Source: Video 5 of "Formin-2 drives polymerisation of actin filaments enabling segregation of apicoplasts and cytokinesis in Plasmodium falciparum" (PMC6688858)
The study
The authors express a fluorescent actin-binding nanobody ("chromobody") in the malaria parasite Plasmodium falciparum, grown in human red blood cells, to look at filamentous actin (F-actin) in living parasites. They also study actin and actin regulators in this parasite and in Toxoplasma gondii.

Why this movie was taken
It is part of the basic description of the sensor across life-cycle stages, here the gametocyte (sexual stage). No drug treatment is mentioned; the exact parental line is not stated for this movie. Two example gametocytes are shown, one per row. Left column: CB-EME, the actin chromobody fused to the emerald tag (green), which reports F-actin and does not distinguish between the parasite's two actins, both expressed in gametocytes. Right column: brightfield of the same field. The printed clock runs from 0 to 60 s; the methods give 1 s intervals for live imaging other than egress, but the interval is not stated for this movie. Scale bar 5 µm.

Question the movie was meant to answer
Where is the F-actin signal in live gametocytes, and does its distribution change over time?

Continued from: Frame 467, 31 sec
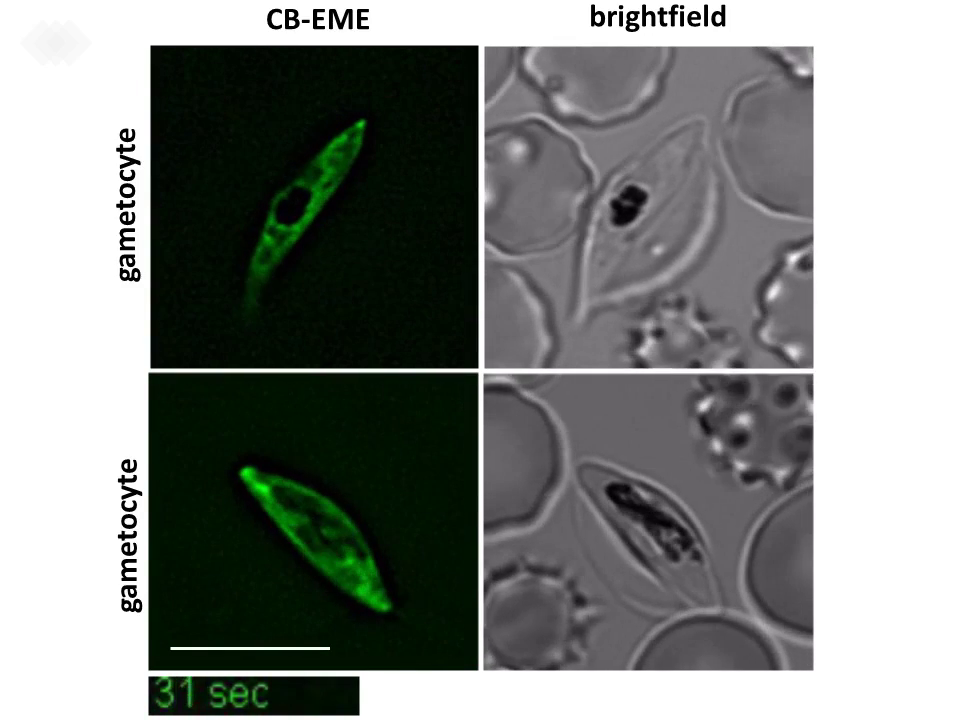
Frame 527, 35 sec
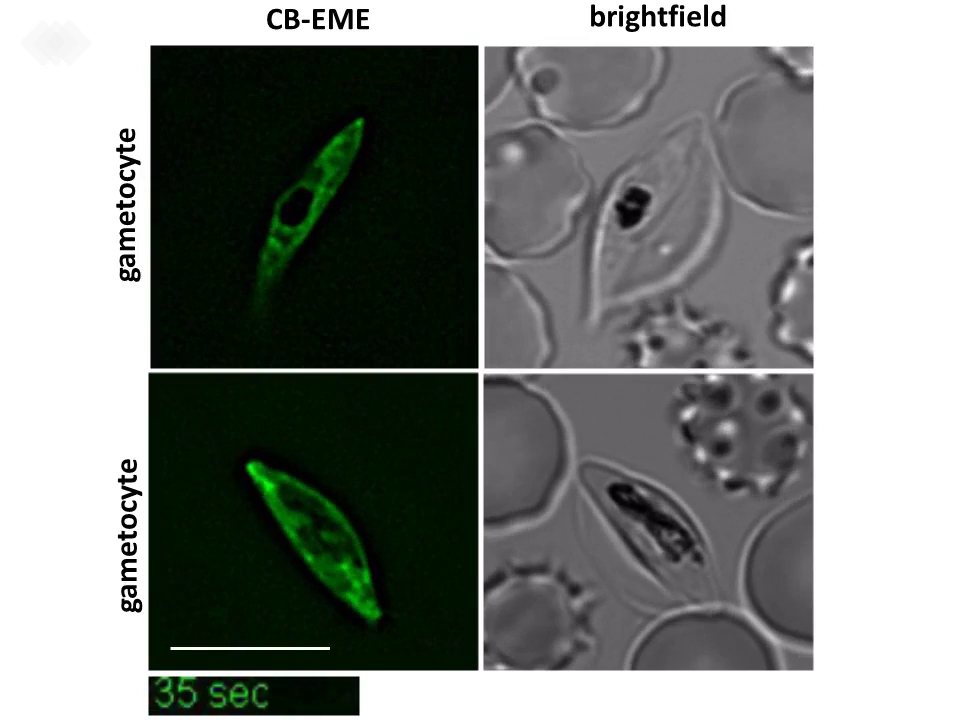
Contact with neighbouring cells and drift still seem to be moving these parasites. The slender gametocyte's host cell first swings its narrow end slightly back until 33 s, then reverses and ends a few degrees beyond its start, mostly after 33 s. As it does, a gap opens along the red cell it was pressed against, whose edge becomes wavy. A swing that reverses fits jostling better than directed motility. Chromobody still marks the tip, and the rim around the hemozoin widens and becomes smoother without opening.

The plumper gametocyte reverses too: after turning back until 31 s, it turns about seven degrees in its original direction by 35 s, in uneven steps and at constant length, and brightfield shows a smaller, later turn. Chromobody stays at both poles. The line beneath the curved edge sharpens and the interior pockets reopen, with small bright foci among the strands near one pole. Because the pockets closed and reopened within seconds, a shifting optical slice remains likely; turnover of fine filaments could add to it.

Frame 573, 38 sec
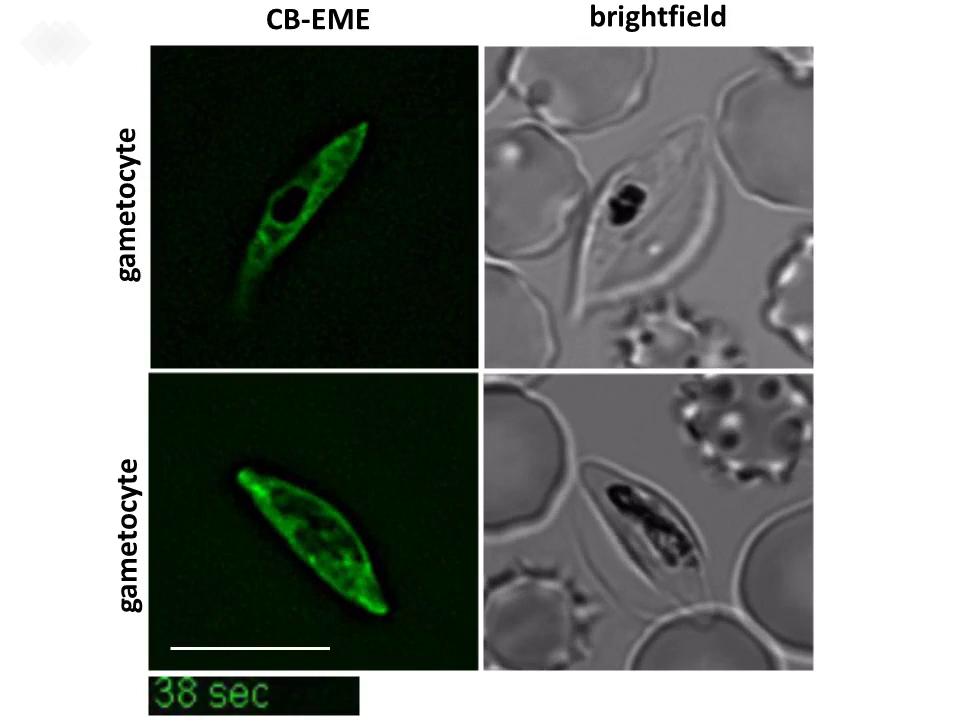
The plumper gametocyte is rocked hard: it turns about six degrees further in its original direction by 36 s, slips back slightly by 37 s, then swings back about ten degrees in a single second by 38 s. A stiff body thrown back and forth strengthens the case for passive movement over steady, directed motility. Brightfield shows the same swing and recoil, up to a second later, so its host cell and hemozoin move with it.

Chromobody stays at both poles and beneath the curved edge throughout. The cap at one pole becomes rounder, and the interior pockets widen as the bright foci near the other pole become less distinct. Most of this accompanies the abrupt recoil, so a new optical slice is likely, with strand turnover possible.

The slender gametocyte holds until 37 s, then swings its fading end about five degrees, carrying its host cell and hemozoin as neighbouring red cells shift. Its tip signal persists, while the closed rim around the hemozoin becomes a smoother oval, with a small dim pocket clearer beside it.

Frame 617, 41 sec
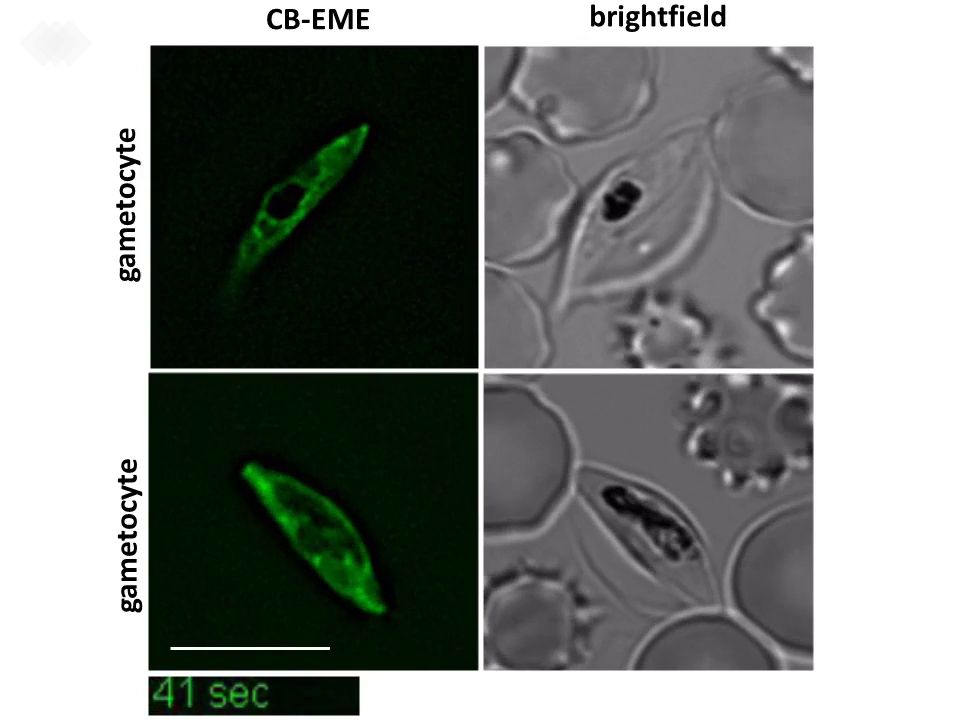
The slender gametocyte is still being turned back. Its fading end swings about four degrees around the bright tip in fluorescence, with one small recoil, and its hemozoin turns about seven degrees in the later-sampled brightfield image; its length barely changes. The host cell moves with it, and the host's side presses closer against the adjoining red cell. Crenated cells in both fields roll or tilt, their spikes changing position, so jostling and drift remain the likely causes. The chromobody rim around the hemozoin goes from a smooth oval to a more angular outline but stays closed, the same reversible change seen before.

The plumper gametocyte almost pauses, turning only about three degrees in small steps. Even so, one polar cap becomes blunter and less knob-like, while strands near the other pole blend into a broader patch beside smaller pockets. With so little in-plane turning, rotation alone cannot explain this; a slight tilt or local filament turnover could. F-actin-associated signal at the poles and beneath the curved edge persists.

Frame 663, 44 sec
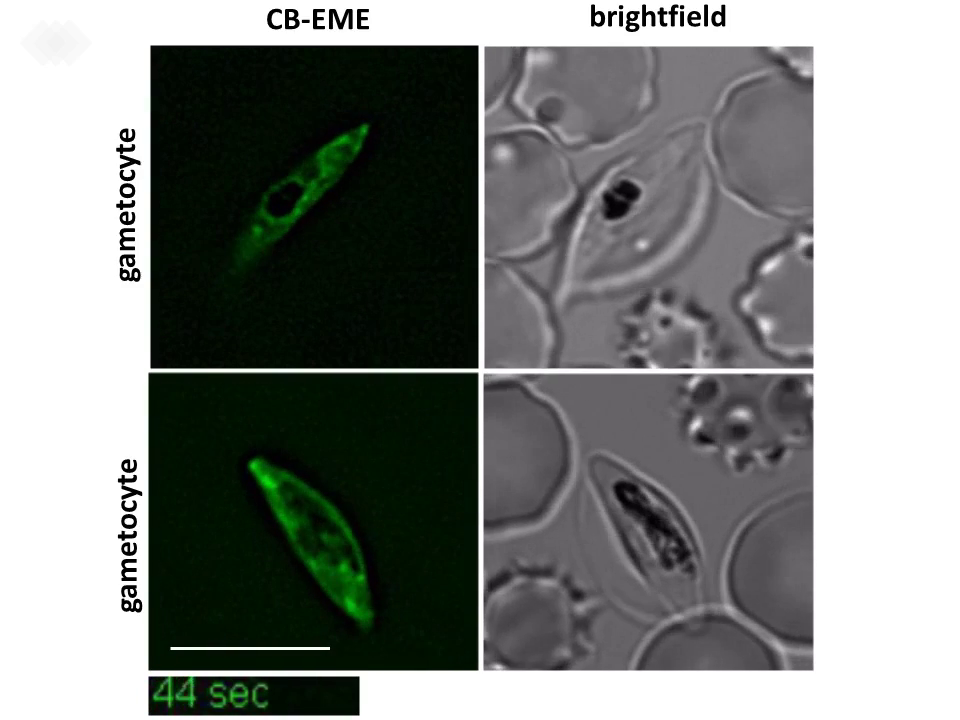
The plumper gametocyte is rocked again rather than steadily driven. It turns about six degrees between 41 and 42 s, recoils slightly by 43 s, then turns again, for a net change near eight degrees. Its host cell's upper end pulls away from the adjoining red cell, swings back to it at 43 s and separates again. This time brightfield follows each swing, so the channel mismatch is not constant. A stiff parasite tilting among drifting, rolling crenated cells still explains the movement best.

Chromobody persists at both poles. The line beneath the curved edge sharpens and the neighbouring pocket opens, while the far pole's tip dims, leaving a bright bar just behind it. Simultaneous sharpening and dimming suggests a tilted slice, though local filament turnover remains possible.

The slender gametocyte barely turns. Its bright tip persists and the closed rim around the hemozoin becomes smaller and rounder. Its fading end grows hazier while its host stays put, so a slight change in depth is likely, without evidence of lasting actin loss.

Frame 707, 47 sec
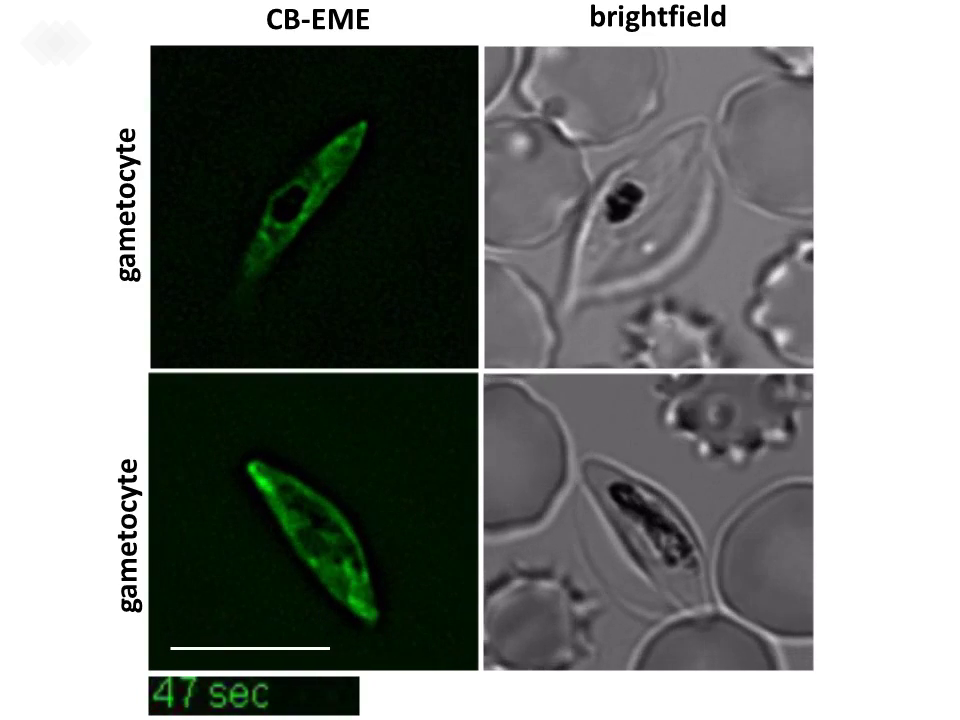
The plumper gametocyte rocks back by about three degrees in small steps until 46 s and then stops, and its host cell regains contact with the red cell it had just left. One more small reversal again fits a stiff parasite jostled by its surroundings.

As it recoils, the far pole's dimmed tip brightens into a continuous cap, supporting the earlier reading that tilt, not actin loss, had hidden it. The line under the curved edge persists, while interior strands between the signal-poor pockets become more distinct; a new optical slice or fine filament turnover could do this.

The slender gametocyte swings its fading end about six degrees around its still-bright tip. Two neighbouring red cells come together beside its host and the nearby crenated cell tilts, so crowding probably contributes. The rim around the hemozoin widens from round to angular but stays closed, repeating its reversible changes, and gives no sign of lasting actin redistribution.

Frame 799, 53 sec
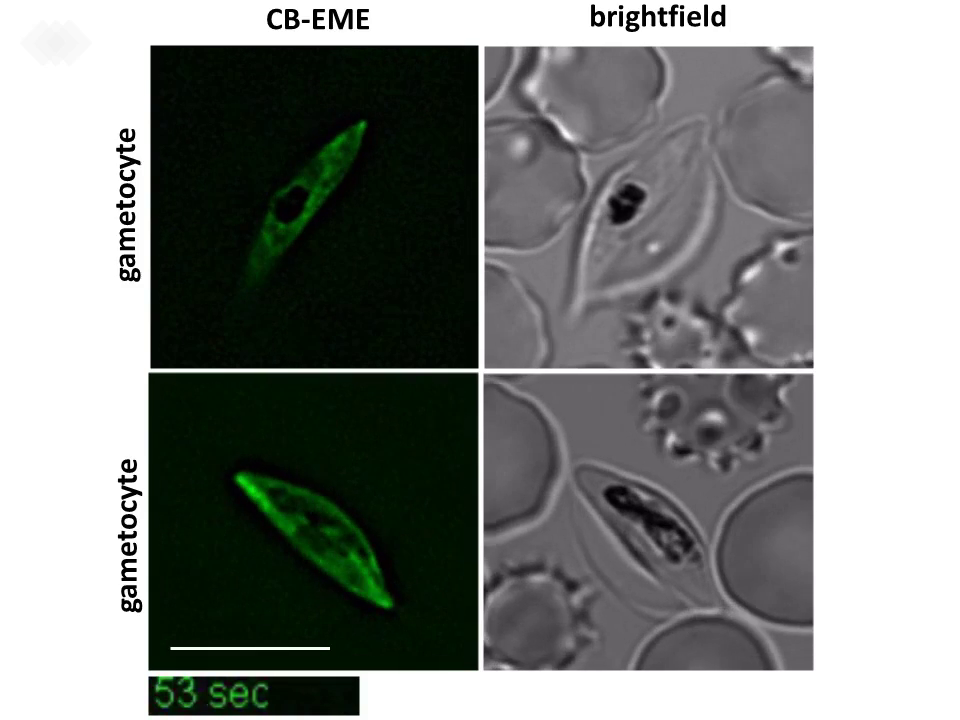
The plumper gametocyte jitters by a few degrees until about 51 s, then turns back against its original direction by roughly 12 degrees by 53 s, at nearly constant length. The crenated red cell near it, which isn't touching it, rolls over abruptly as the turn begins, showing a new face of spikes. This shared timing suggests that fluid movement or settling in the medium disturbs both, and it strengthens the passive explanation.

During the turn, the pole that was a broad, speckled patch tapers to a compact bright tip, while chromobody forms a longer streak behind the opposite pole. The interior pockets narrow and lengthen. Tilt probably contributes, with strand turnover possible, but the poles and curved edge stay marked.

The slender gametocyte rocks its fading end about six degrees by 49 s, then most of the way back, while crenated cells close in beside its host. Its bright tip persists, but the mesh becomes hazier and the rim around the hemozoin smaller and dimmer. The rim keeps its contrast against the rest of the body, about 1.4-fold, so bleaching of the whole cell plus a small change in depth can account for this, and local filament loss need not be invoked.

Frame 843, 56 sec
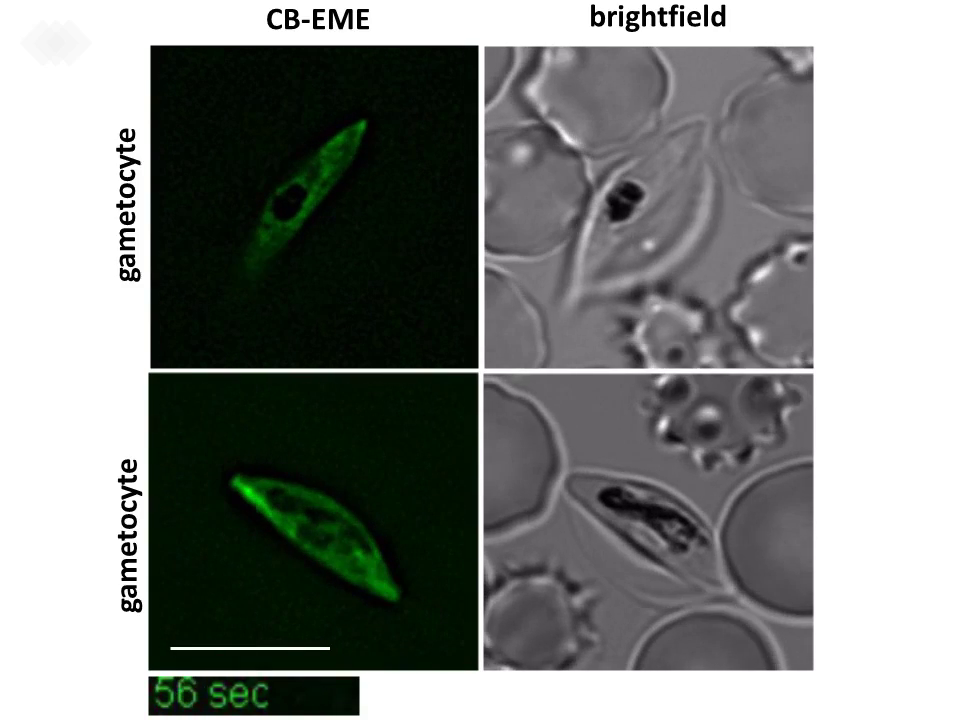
The plumper gametocyte is still being turned as a stiff body. It swings about six degrees by 55 s, mostly in the first second, then slips back slightly by 56 s, with its length unchanged. Brightfield follows this time: the hemozoin tilts along, and the end of the host cell that stood clear of the adjoining red cell comes to touch it. The contact may have helped stop the swing.

Chromobody stays at both poles, but the tip that was compact becomes broader and blunter, while at the other pole the extreme tip dims and a bright bar remains behind it. The line beneath the curved edge grows more diffuse as the nearby pocket opens. As in earlier swings, a tilted slice probably explains this, with local filament turnover possible.

The slender gametocyte barely moves, although a red cell presses up to its host and the crenated cell beside it rolls. Its tip stays marked, and the rim around the hemozoin remains faint but closed, so it shows no clear actin redistribution.

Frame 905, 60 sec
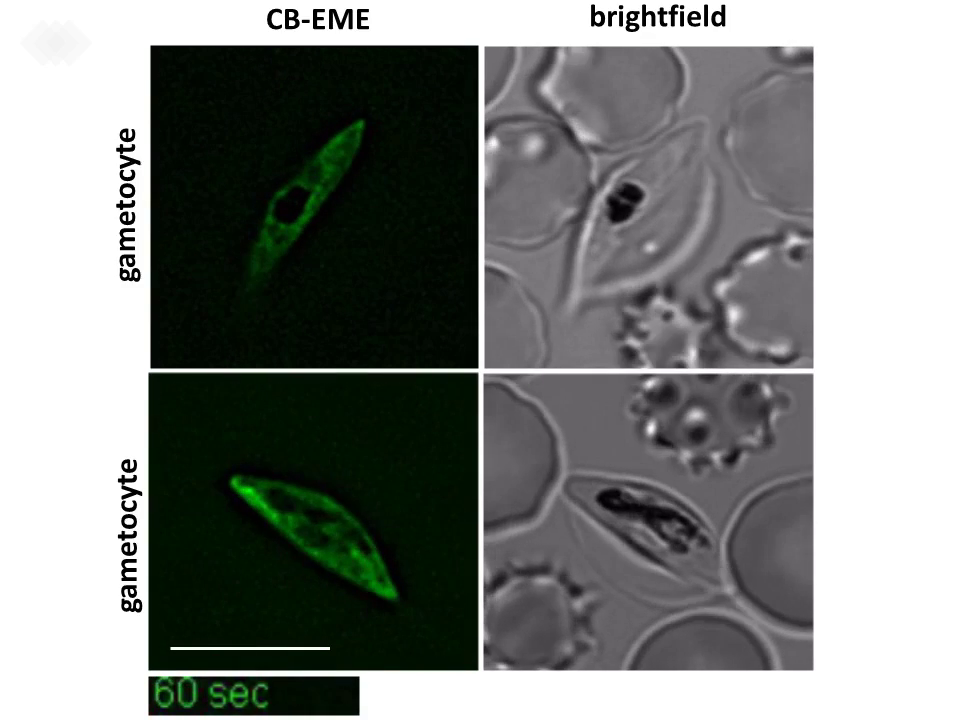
Both gametocytes come almost to rest, each within about three degrees of where it was, while crenated cells beside them keep rolling. Motion of the medium therefore continues, but the parasites are probably wedged against their neighbours.

Even so, chromobody in the plumper parasite changes. The pole that had dimmed at its extreme tip regains a rounded cap, while the opposite pole goes from blunt to pointed. The hemozoin hardly rearranges, so this needs either a slight tilt or local filament turnover. In the slender parasite, the faint rim around the hemozoin becomes clearer, wider and angular again, and the mesh sharpens, as expected if the haziness since 53 s came from depth rather than filament loss.

Over the minute, F-actin-associated signal stays enriched at the plumper parasite's poles and periphery, and at the slender one's tip and around its hemozoin compartment. Total signal has fallen smoothly to about half in both, which fits bleaching, and pole-to-body contrast has not fallen with it. Finer strands fluctuate without net redistribution between these sites. Separating filament turnover from tilt would need volume imaging or an actin-disrupting drug.

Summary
The gametocyte grows inside its red blood cell, and other work shows that a membrane and microtubule pellicle makes its elongated shape stiff. Here chromobody reports F-actin together with some unbound cytoplasmic sensor. From 0 s the plumper parasite carries signal at both poles, along its periphery and in interior strands. The slender one has a bright tip, a mesh and a closed rim around its hemozoin.

The plumper parasite turns about 27° by 13 s and about 50° by 24 s. It then rocks between about 42° and 55° until 51 s, with swings of up to 10° in one second, and swings back to about 33° from its start by 60 s. The slender parasite rocks within roughly 13°. Both keep their shape as neighbouring red cells move, so the motion is probably passive; gametocytes are described as non-motile (PMC10439200), although an uncharacterised, perhaps passive, mobility has been reported for mature *P. berghei* gametocytes in mice (PMC5966192).

Polar caps and strands change within seconds, but the overall layout returns. Signal falls smoothly to about half in both by 60 s, most simply by bleaching: in another movie of this study, the sensor in an asexual parasite lacking actin 1 fades just as much. Poles and tip dim with the rest of the cell and stay as enriched relative to it as at the start.

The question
The movie answers the question partly. F-actin-associated signal lies at both poles and the periphery of the plumper gametocyte (0, 13, 44 and 60 s), and at the tip, in a mesh and around the hemozoin of the slender one (0, 29, 44 and 60 s). Tip accumulation agrees with antibody staining of actin in stage IV gametocytes (PMC10439200).

The distribution fluctuates finely, as in the plumper parasite's blurred pole and hooked strand at 29 s and its sharper curved edge at 44 s. With rotation removed, patterns one second apart are nearly the same (correlation about 0.95), and similarity to the first image declines to 0.6–0.7 by 60 s, so fine detail changes while the main sites do not. Tilt and focus changes accompany many fluctuations, so filament turnover is neither shown nor excluded. The study's asexual parasites show a smoother signal after cytochalasin D or loss of actin 1, which suggests that the strands here are partly filamentous, but no such control is shown for gametocytes.

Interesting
1. Chromobody rims the hemozoin compartment of the slender parasite at every time shown, about 1.4 times brighter than the rest of the body. Actin might support or position this vacuole, or cytoplasm may simply be squeezed around it; a cytochalasin-treated asexual parasite in this study can show a comparable rim. Confidence that the rim is real is high; that it is filamentous, low. Test with a vacuole-membrane marker, free emerald and cytochalasin D.

2. The plumper parasite often has a broad band along its flatter edge and a thin line beneath the curved one (13, 44 and 60 s). Actin could follow an asymmetric pellicle or microtubule array. Confidence is moderate for the pattern and low for the cause. Test with a live microtubule dye, volume imaging and microtubule depolymerisation.

3. Hemozoin is compact in the slender parasite but spread out in the plumper one. In stage V gametocytes, central pigment is typical of females and scattered pigment of males (PMC3012678), so sex or stage might underlie their different actin patterns. Confidence is low with two probably younger cells. Test with sex-specific reporters across staged gametocytes.

